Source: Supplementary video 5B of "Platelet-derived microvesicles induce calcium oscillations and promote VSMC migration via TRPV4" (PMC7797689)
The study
The authors collect microvesicles (PMVs) released by collagen I-activated rat platelets, add them to cultured rat aortic vascular smooth muscle cells, and study cytoplasmic calcium and cell migration, including the possible role of the membrane calcium channel TRPV4.

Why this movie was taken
It belongs to the TRPV4 knockdown experiment. The cell was transfected with a Cy3-labelled siRNA against TRPV4 (si-1-Cy3); the companion movie 5A shows the non-silencing control. The cell carries a FRET calcium biosensor (ECFP and YPet). The picture is a heat map of the FRET/ECFP emission ratio: hot colours mean a high ratio (high calcium), cold colours a low ratio; Cy3 is not displayed. Single panel, black background. The movie is described as covering before and after PMV addition, but the frame of addition is not marked. Images were taken every 30 s; the file repeats frames (60 frames, about 20 distinct). No clock or scale bar is printed.

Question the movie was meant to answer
How does cytoplasmic calcium behave over time, and where in the cell, when PMVs are added to a cell with TRPV4 knocked down?

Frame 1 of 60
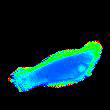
A single aortic smooth muscle cell is at low to moderate cytoplasmic calcium. This opening picture cannot be taken as its rest before PMVs: the file's closing picture is an exact copy of it, so it probably belongs to the end of the recording. These cells normally keep cytosolic calcium far below the outside level by pumping it out and into the sarcoplasmic reticulum. Calcium then enters through plasma-membrane channels such as TRPV4 or leaves the stores through IP3 and ryanodine receptors, and can drive contraction and migration. The sensor reports this because calcium binding brings ECFP and YPet into closer coupling, raising the FRET/ECFP ratio. Here siRNA has targeted TRPV4, so the experiment asks whether platelet microvesicles can still raise calcium without much of that entry route; the frame cannot show how complete the knockdown is.

The elongated cell has its lowest ratio throughout the thick central body, and intermediate values along one long flank and at both ends. Higher calcium beneath the membrane could explain this gradient, but dim, thin cytoplasm is known to give false edge gradients in ratio images (PMC8418531). Extreme values at the outermost rim, high on one flank and low on parts of the other, also suggest slight channel misalignment. A small round body of modestly higher ratio near the broader end is probably an organelle, perhaps a nucleus or nucleolus, in which the sensor reads differently. One frame cannot separate these.

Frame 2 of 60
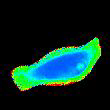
The smooth muscle cell holds low bulk calcium in what is probably the true first image of the recording: its central body has the same low FRET/ECFP ratio as the opening picture. Because that picture seems to come from the end, differences between the two do not show what the cell did in one 30 s step, and no calcium rise or fall should be read from them. What can be said is that no calcium wave is spreading through the body at this moment. A large release from the sarcoplasmic reticulum would be expected to raise this region within seconds, so none is in progress, though brief transients would be missed at this sampling.

The periphery reads intermediate nearly all the way round, including across most of the blunt end, with the highest values on the outer rim. Calcium entry under the membrane could contribute, but the cytoplasm is thin and dim there, so a small background or alignment error between the channels would do the same. The broader end is drawn to a point and the blunt end is smoothly rounded, without spikes. The small round body is present here too, which favours a stable structure over a fleeting calcium release.

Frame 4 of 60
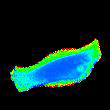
The smooth muscle cell changes its outline over this 30 s, but mounts no global calcium response: the FRET/ECFP ratio stays low through its central body, so neither store release nor channel entry has raised bulk calcium by the time of this image. With the time of PMV addition unknown, this could be continued rest or a lack of response after TRPV4 knockdown.

The blunt end falls from an intermediate to a lower ratio across much of its width, not just at the rim. Local calcium may have dropped there as pumps and exchangers cleared it, but this end is probably thin, so a small change in thickness, focus or background could do the same. The flanks change in opposite directions, the long flank rising while stretches of the other drop very low, which favours a shifted offset between the emission channels over entry under the membrane.

The blunt end becomes squarer, with one corner drawn to a point, and the margin beside the still pointed broader end draws in, consistent with edge remodelling. The cell and its small round body also shift sideways together by one or two percent of the cell's length, so part of the change is movement of the whole cell or the stage rather than protrusion.

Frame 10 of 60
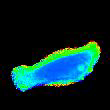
The smooth muscle cell holds its bulk calcium low and steady over about another minute: the ratio in the central body does not change, so no calcium entry or store release large enough to spread through the cell shows at this sampling.

The blunt end rose to an intermediate ratio across its width and then fell back, ending close to where it began. The fall reported there in the last note therefore now looks like part of a fluctuation rather than calcium being cleared. Small, local calcium changes limited to this end remain possible. However, as its rim dropped, the rim at the opposite tip rose, which favours a shifting channel offset acting on thin, sloping cytoplasm.

Both ends have become rounder, probably through modest edge remodelling by the actin cortex, with no net advance that would indicate migration. The small spot still holds its place, as a stable structure would.

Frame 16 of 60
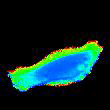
The smooth muscle cell still shows no calcium wave spreading through its body: the central ratio stays low for about another minute, at most a shade higher by the end, which is too slight to count as a response. Neither store release nor remaining entry routes have visibly loaded the bulk cytoplasm, though without the time of PMV addition this cannot yet be credited to TRPV4 knockdown.

The long flank fell and then rebounded above its starting level, now joined by the adjoining half of the blunt end. Entry beneath the membrane could contribute to the rebound, but the opposite flank did the reverse, rising and then falling below its start, so shifting channel offset remains the likelier main cause.

The blunt end has extended one corner into a short point over both steps, and the opposite tip has become more angular, probably through local actin-driven protrusion. The small round body keeps its size and contrast, as a stable organelle would; a faint streak of slightly higher ratio lies beside it, toward the broader tip.

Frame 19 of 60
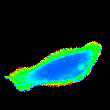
The smooth muscle cell still keeps its bulk calcium low: the central ratio is unchanged, so about 30 s more pass without a wave from the stores or membrane channels.

The blunt end now reads intermediate across nearly its full width, including cytoplasm set back from the rim. Edge offset explains that inner rise poorly, so a small local calcium increase is possible, but this end has risen and fallen before, and thin cytoplasm or a focus change could do the same. Elsewhere, the long flank falls slightly as the opposite side of the broader end rises, evening out the rim, as expected if the channel offset shrank.

The blunt end also extends a narrow spike beyond its former outline, by about 3% of the cell's length, while the margin beside it draws in. This is probably actin-driven protrusion with local retraction, and the cell body has not advanced. The small round body stays in place, unchanged in width.

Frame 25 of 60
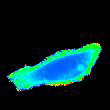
The smooth muscle cell keeps its bulk calcium low for roughly another minute, with no rise in the central ratio. If the PMVs are already present, they have set off no store release or channel entry large enough to load the cytoplasm at this sampling.

The blunt end drops back from an intermediate to a lower ratio, including inside the rim, so the rise there in the last note was passing. A brief local calcium rise cleared by pumps remains possible, but fluctuating focus or thickness in thin cytoplasm is at least as likely. The flanks again moved in opposition: the long flank rose slightly as the other fell, then the pattern reversed, as a shifting channel offset would produce.

The spike at the blunt end lasted about one more image and then mostly withdrew, leaving a straighter margin between two corners. The actin-driven protrusion was probably not stabilised by adhesion, and the cell has made no net advance. The small spot stays in place, slightly broader.

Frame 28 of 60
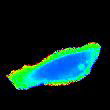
The smooth muscle cell stays at low bulk calcium for another 30 s or so: the ratio in its central body does not change, so still no store release or channel entry has spread through the cytoplasm.

The long flank and the adjoining half of the blunt end rise to intermediate values, with very high values at the outermost rim, while the side of the broader end facing the other way falls. This again fits a shifted channel offset better than calcium entry under the membrane. The rise in the blunt end does reach well inside the rim, so a small local calcium increase cannot be excluded, but this thin region has risen and fallen repeatedly without spreading into the body.

One corner of the blunt end rounds off while the other stays pointed, and the tip of the broader end is more angular, consistent with slight cortical remodelling without net advance. The small spot is more compact again and still in place.

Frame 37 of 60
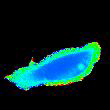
The smooth muscle cell is remodelling its edge while bulk calcium stays low: the central ratio does not change over about 90 s. On the long flank near the blunt end, a small projection appears and lengthens over three successive images into a spike with a triangular base. It reaches beyond the earlier outline, so it is probably actin-driven protrusion rather than only a fibre left by retraction. The adjacent corner also sharpens into a pointed tip as the margin beside it draws in slightly, but the cell body has not advanced.

No sustained calcium rise accompanies this growth. The blunt end falls, partly recovers and falls again, and extreme values on the thin spikes are unreliable. Protrusion here therefore needs no visible global calcium signal, though brief local ones could be missed. The long flank falls as the opposite side and the broader end rise, again fitting channel offset. The small spot persists.

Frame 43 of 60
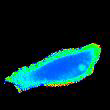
The smooth muscle cell withdraws one protrusion and extends another, while bulk calcium stays low: over about 60 s the ratio in the central body does not rise. The spike on the long flank leans over and thins at its tip in the first 30 s, then is gone in the next, leaving a nearly smooth margin. Its actin core probably lost support before adhesions could anchor it, like the earlier spike. In that second step the far corner of the blunt end extends a new narrow point, and the margin between the two corners bows inward, perhaps through cortical actomyosin tension. The cell body makes no net advance.

The long flank and adjoining half of the blunt end rise sharply, then fall back. The opposite side does the reverse, so channel offset remains the best explanation, although the change reaches inside the rim and a local calcium contribution cannot be excluded. The small spot persists.

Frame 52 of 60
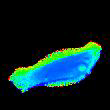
The smooth muscle cell draws in its blunt end while bulk calcium stays low: the central ratio does not rise over about 90 s. The newest narrow point there is gone within 30 s, and the corner blunts, then sharpens again by the last image. The other corner shortens over the whole interval, while the inward-bowed margin between them straightens. Probably actomyosin retracts poorly anchored protrusions as actin rebuilds the edge elsewhere; a shoulder on the adjoining flank and a sharper tip at the broader end fit this. The cell body does not clearly advance.

The long flank and its half of the blunt end rise in the first 30 s and stay mostly elevated, longer than the brief swings before. Sustained entry under the membrane could contribute, but the opposite side falls in the same step and stays low, so a channel offset that has persisted remains likelier. The small spot persists.

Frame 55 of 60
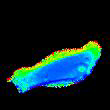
The smooth muscle cell again probes outward from its blunt end without raising bulk calcium: the ratio in the central body stays low over about 30 s. The corner that had been shortening now puts out a short, narrow point beyond its earlier outline, while the shoulder beside it rounds off and the opposite corner becomes blunter. Actin polymerisation probably drives the point, but similar ones here have withdrawn within a minute or two, and the cell body does not advance.

The long flank and the tip of the broader end rise further, while the opposite flank and the far corner of the blunt end fall, making this the most lopsided rim so far. Calcium entry beneath the membrane could add to the rise, but the matching fall on the other side favours a larger channel offset, so the very high ratio on the new point is not evidence of local calcium driving it. The small round body persists and stands out slightly more from its surroundings. The faint streaks beside it, toward the tip, are sharper than before but not new; their neighbouring low bands fit a larger offset at fine internal structure better than calcium release.

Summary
Vascular smooth muscle cells keep cytosolic calcium low by pumping it out and into the sarcoplasmic reticulum, and raise it through membrane channels, including TRPV4, or store release. The FRET/ECFP ratio reports the balance. Twenty distinct images span about 9.5 minutes; the file's first frame duplicates its closing image and its last frame duplicates the starting one, so the sequence really starts at frame 2. This TRPV4 siRNA-treated cell held a low, nearly constant ratio through its central body, with no wave or global rise. The thinner periphery read higher and fluctuated. The blunt end rose and fell repeatedly, most widely in the first 4.5 minutes, and opposite flanks usually changed in opposite directions, which fits shifting channel offset better than calcium entry. From about 7.5 to 9 minutes the long flank stayed elevated while the opposite side stayed low; the long flank then partly fell back in the last image.

The edge was active throughout. The blunt end extended a spike at about 2.5 to 3 minutes and had mostly withdrawn it by 4. A flank spike grew between about 5 and 6 minutes and was gone by 7, and another point formed near 9. The probable process is actin-driven protrusion without lasting adhesion. The cell body made no clear advance.

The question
Partly answered. Bulk calcium in this cell stays low and steady, with the higher ratios mostly confined to the periphery, as frames 2, 10, 25, 37, 55 and 58 show. The non-silencing control cell of movie 5A behaves differently: its central ratio is flat for 15 images, steps up at image 16, and then surges in about nine brief episodes between images 22 and 64, most lasting one image and some strongest at one end. Nothing like this occurs in the knockdown cell, which is consistent with PMVs needing TRPV4 to raise calcium, but does not prove it. The control file has 100 images and this one only 20, and the control's first strong surge comes at image 22. If PMVs were added as late here, too little time would remain to see a response. The addition is unmarked in both, knockdown is not measured here, there is one cell in each, and no ionophore shows that this cell's sensor can still respond. Small entry under the membrane and transients shorter than 30 s cannot be excluded.

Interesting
1. Spikes grow and withdraw within a minute or two while bulk calcium stays low (frames 19, 37, 43, 55). The control cell also makes short-lived spikes, so they are not special to knockdown. In fibroblasts, TRPV4 supports lamellipodial protrusion through local calcium entry that hardly alters whole-cell calcium, and not by way of integrin adhesion (PMC11974816, preprint). These spikes may therefore run on TRPV4-independent actin turnover, or on local calcium too small to see here. The protrusions are clear, the mechanism speculative. Image LifeAct, paxillin and a membrane-targeted calcium sensor, with and without TRPV4 or PMVs.

2. A round body of modestly higher ratio, about 5 to 6% of the cell's length across, keeps its place near the broader end throughout. Companion cells (2A, 2B and 5A) contain paired round bodies of similar look, with smaller dots inside them in 2A and 2B, and the ratio in the bodies rises along with the cytoplasm. It is therefore probably a nucleus or nucleolus in which the sensor reads differently, rather than a calcium microdomain. I am confident it persists, less so of its identity. Stain DNA and nucleoli, and use a calcium-insensitive sensor.

3. The long flank's late rise outlasts earlier swings and reaches inside the rim (frames 46 to 55). Residual entry through other channels is possible, but the opposite side's fall makes channel offset likelier. Swings that raise or lower the whole periphery together, as from frame 10 to 13, are not explained by offset; background or focus errors in thin cytoplasm are likely (such errors produce false edge gradients, PMC8418531), though real shallow calcium changes remain possible. Confidence in a calcium change is low. Register the channels with beads, then remove external calcium or use a membrane-targeted sensor.

